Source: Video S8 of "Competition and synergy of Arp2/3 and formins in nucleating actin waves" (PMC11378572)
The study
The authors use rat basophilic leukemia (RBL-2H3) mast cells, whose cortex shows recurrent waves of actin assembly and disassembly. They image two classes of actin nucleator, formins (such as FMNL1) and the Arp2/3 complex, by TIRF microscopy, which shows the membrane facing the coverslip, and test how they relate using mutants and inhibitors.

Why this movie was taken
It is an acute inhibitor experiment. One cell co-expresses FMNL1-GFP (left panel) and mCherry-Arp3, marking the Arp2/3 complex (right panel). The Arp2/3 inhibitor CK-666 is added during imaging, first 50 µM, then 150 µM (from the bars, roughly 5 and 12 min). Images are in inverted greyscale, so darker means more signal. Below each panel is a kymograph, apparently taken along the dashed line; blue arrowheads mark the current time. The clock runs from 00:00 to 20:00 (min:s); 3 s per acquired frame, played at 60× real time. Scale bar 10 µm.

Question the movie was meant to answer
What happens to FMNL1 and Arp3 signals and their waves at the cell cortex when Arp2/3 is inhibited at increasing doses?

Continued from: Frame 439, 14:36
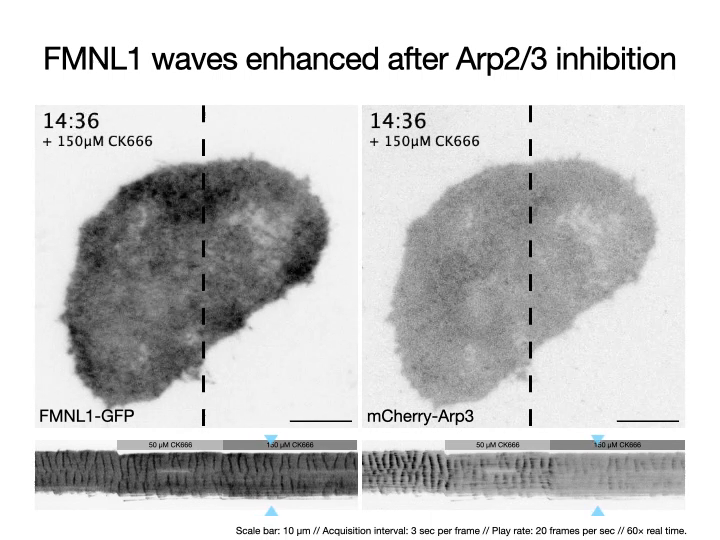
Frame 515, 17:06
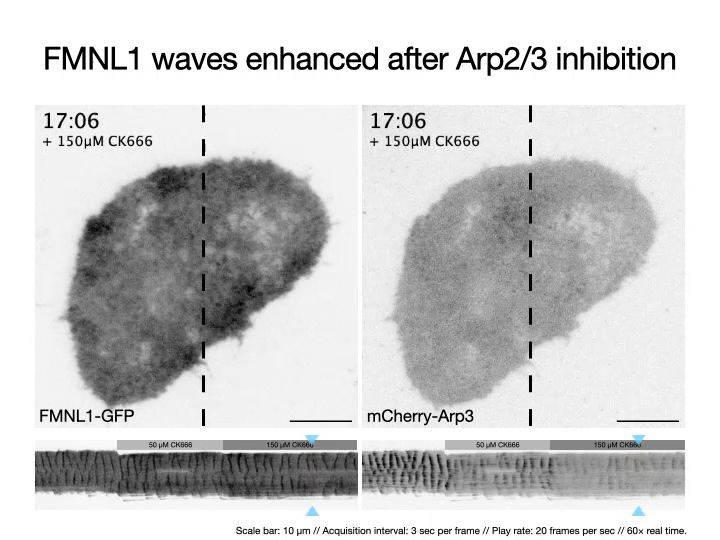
The cortex keeps running FMNL1 waves five minutes into 150 µM CK-666, now at about their pre-drug amplitude, and a small part of the Arp2/3 pool still answers them. FMNL1 fills a broad upper-left zone and a lower-lobe patch at 15:03, an upper-interior patch at 16:15, and an upper-left rim with interior patches at 16:39. Sparse Arp3 puncta gather in the left interior at 15:03, more clearly at 15:27, again at 16:03 and 16:30, and near the cell centre at 16:39. By 17:06 they are gone apart from a faint upper-midline haze. The near-uniform Arp3 at 14:36 was therefore a low phase, not complete loss: upstream activation still pulses roughly every 33 s, and some Arp2/3 responds.

At 15:27 the puncta sit on the inner side of the FMNL1 zone, the same spatial order seen before the drug, and across this stretch Arp3 follows FMNL1 by about 2–3 s both inside and at margins. The order in which the two respond therefore does not depend on dense branched actin. FMNL1 is strong with little Arp3 at the lower-right margin at 16:15 and 17:06, and in two upper-left foci at 17:06. The outline barely moves, so these FMNL1 zones drive no sustained protrusion.

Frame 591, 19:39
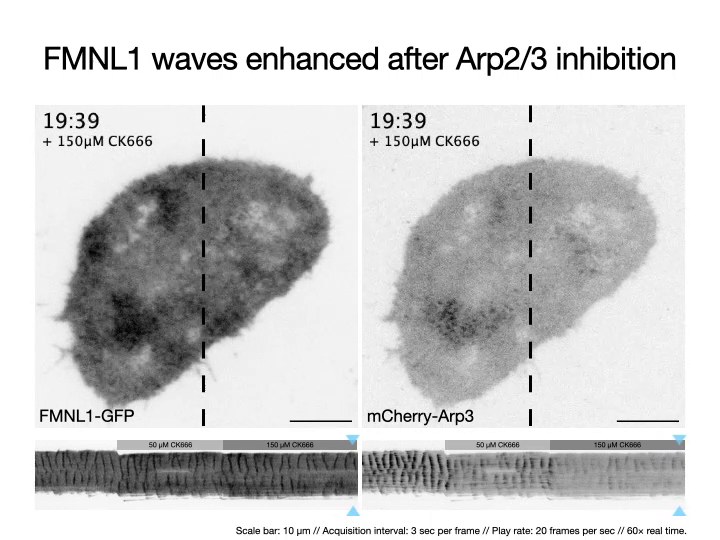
The cortex now fires more slowly, with FMNL1 waves at about pre-drug strength and Arp2/3 foci partly re-forming despite 150 µM CK-666. Arp3 gathers in the left interior at 17:18 and upper midline at 17:27, fades by 17:51, then gathers again in the left interior at 18:06–18:18, along the lower midline at 18:48, and as distinct puncta in the lower-left interior at 19:39. Its wave amplitude has risen from about a fifth of the pre-drug value early in this dose to nearly a third. Block is therefore incomplete and eases somewhat. Falling drug availability or stronger upstream activation could explain this. So could complexes the drug cannot stop: CK-666 fails to block branching by Arp2/3 containing ArpC1B, the isoform that predominates in immune cells (PMC11316031), though its level in this cell is unknown.

These Arp3 zones largely overlap strong FMNL1 patches, supporting shared activation inside. At 19:12, however, FMNL1 forms an intense lower-right marginal focus where Arp3 is sparse, while Arp3 gathers in the left interior where FMNL1 is weak, so recruitment or phase still differs locally.

FMNL1 nearly evens out across the cell at 17:42 before the next wave starts from the margins. Waves now return only about every 40 s and less regularly, yet each pulse lasts as long as before the drug, about 7 s. What lengthens is the quiet time between pulses. Reduced branched actin may delay recovery or make firing less likely, but slow fading of the cell's excitability is also possible.

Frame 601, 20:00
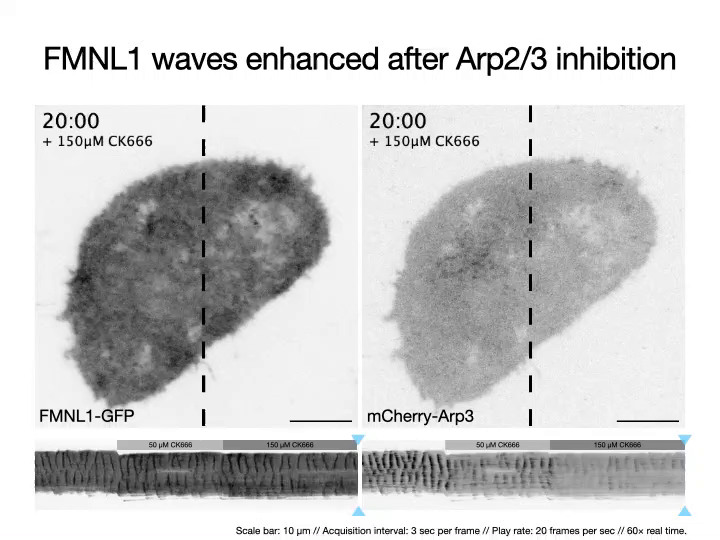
The cortex completes one more FMNL1-led wave under 150 µM CK-666, with residual Arp2/3 assembly trailing behind it. The lower-left FMNL1 patch travels toward the upper cortex at about 0.9 µm per second, nearing FMNL1 that has spread inward from the upper-left margin. By 19:51 they form a band, by 19:54 a thin line, and by 20:00 it is gone. This looks like two colliding waves, each blocked by the other's refractory trail.

Arp3 puncta start in the same place at 19:39 but advance more slowly, so by 19:54 they lie 2–3 µm behind the FMNL1 front, and faint Arp3 persists at 20:00 where FMNL1 has already faded. This shows in one passage, well inside the cell, the lead of about 2 s that the averaged waves have shown since before the drug.

FMNL1 has gathered at the upper-right and left margins, where Arp3 is sparse, probably starting another round. Strong branched-actin assembly is evidently dispensable for FMNL1 waves, while incomplete block leaves open whether a little is needed.

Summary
The mast cell's ventral cortex behaves as an excitable layer: upstream signals, probably Rho-family GTPases, switch on actin nucleators, and delayed inhibition switches them off, so assembly travels and recurs. Before drug (0:00–5:00), dense Arp3 puncta formed and dispersed in waves about every 28 s, moving at about half a micrometre per second. FMNL1 formed broader zones that peaked about 2 s before Arp3, both inside the cell and at margins. For the first seconds of 50 µM CK-666 (5:00–5:12) the cycle ran on. By 5:42–6:12 Arp3 puncta swings had fallen to about half, while FMNL1 waves strengthened by about a quarter. Arp3 then recovered partly, and FMNL1 waves were back at pre-drug amplitude by about 10:00. At 150 µM, from 11:36, dense Arp3 puncta were almost gone by 12:03. FMNL1 waves kept travelling, strengthened by about 30% around 12–13 min, then fell back to pre-drug amplitude by about 15 min. Sparse Arp3 puncta gathered repeatedly from about 15:00 and grew somewhat toward the end. FMNL1 waves continued to 20:00, returning about every 33 s and later about every 40 s, each pulse lasting as long as before.

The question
CK-666 weakens Arp3 waves stepwise, and FMNL1 waves persist. The movie answers this clearly: compare 1:21 with 12:03, and the two kymographs across both drug steps. It also shows FMNL1 enhancement after each dose, but only for a few minutes, after which FMNL1 waves are as strong as before drug while Arp3 remains reduced. The opposite changes in the two channels argue against a simple focus or adhesion effect, but each boost follows an addition, and slow bleaching could hide a longer one. In a companion movie of another cell, 50 µM CK-666 enlarged active-Cdc42 waves by about 40% for at least five minutes, supporting restraint of upstream signalling by Arp2/3. This is one cell, without vehicle control or washout, and residual Arp3 assembly remains, so strict independence from Arp2/3 and the mechanism of enhancement stay open.

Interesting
1. FMNL1 leads Arp3 by about 2 s before drug and 2–3 s under drug, at margins and inside (single case: 19:39–20:00). A companion movie of an untreated cell shows the same order, with a lag of about 4 s. Formin filaments might prime branching, or FMNL1 might simply respond sooner to shared signals. Confidence is high for the order and low for cause; the exact lag is below the 3 s sampling and depends on how the channels were taken in sequence. Test: faster imaging with a Cdc42 activity sensor and acute FMNL1 depletion.

2. The interval between FMNL1 waves lengthens from 28 to about 30, 33 and then 40 s, while pulse duration stays near 7 s, so the quiet phase stretches. Branched actin may speed cortical recovery, or excitability may decline with time. Confidence is moderate for the slowing and low for cause. Test: measure periods across cells with vehicle, CK-689 (inactive analogue) and washout, while tracking GTPase inhibitors.

3. Arp3 assembly partly returns under both doses. CK-666 does not block branching by ArpC1B-containing complexes, which predominate in immune cells (PMC11316031), so some Arp2/3 may be insensitive; loss of drug or stronger upstream activation could also contribute. Confidence is low. Test: fresh drug addition, CK-869 (which inhibits both ArpC1 isoforms) and Arp2/3 depletion.

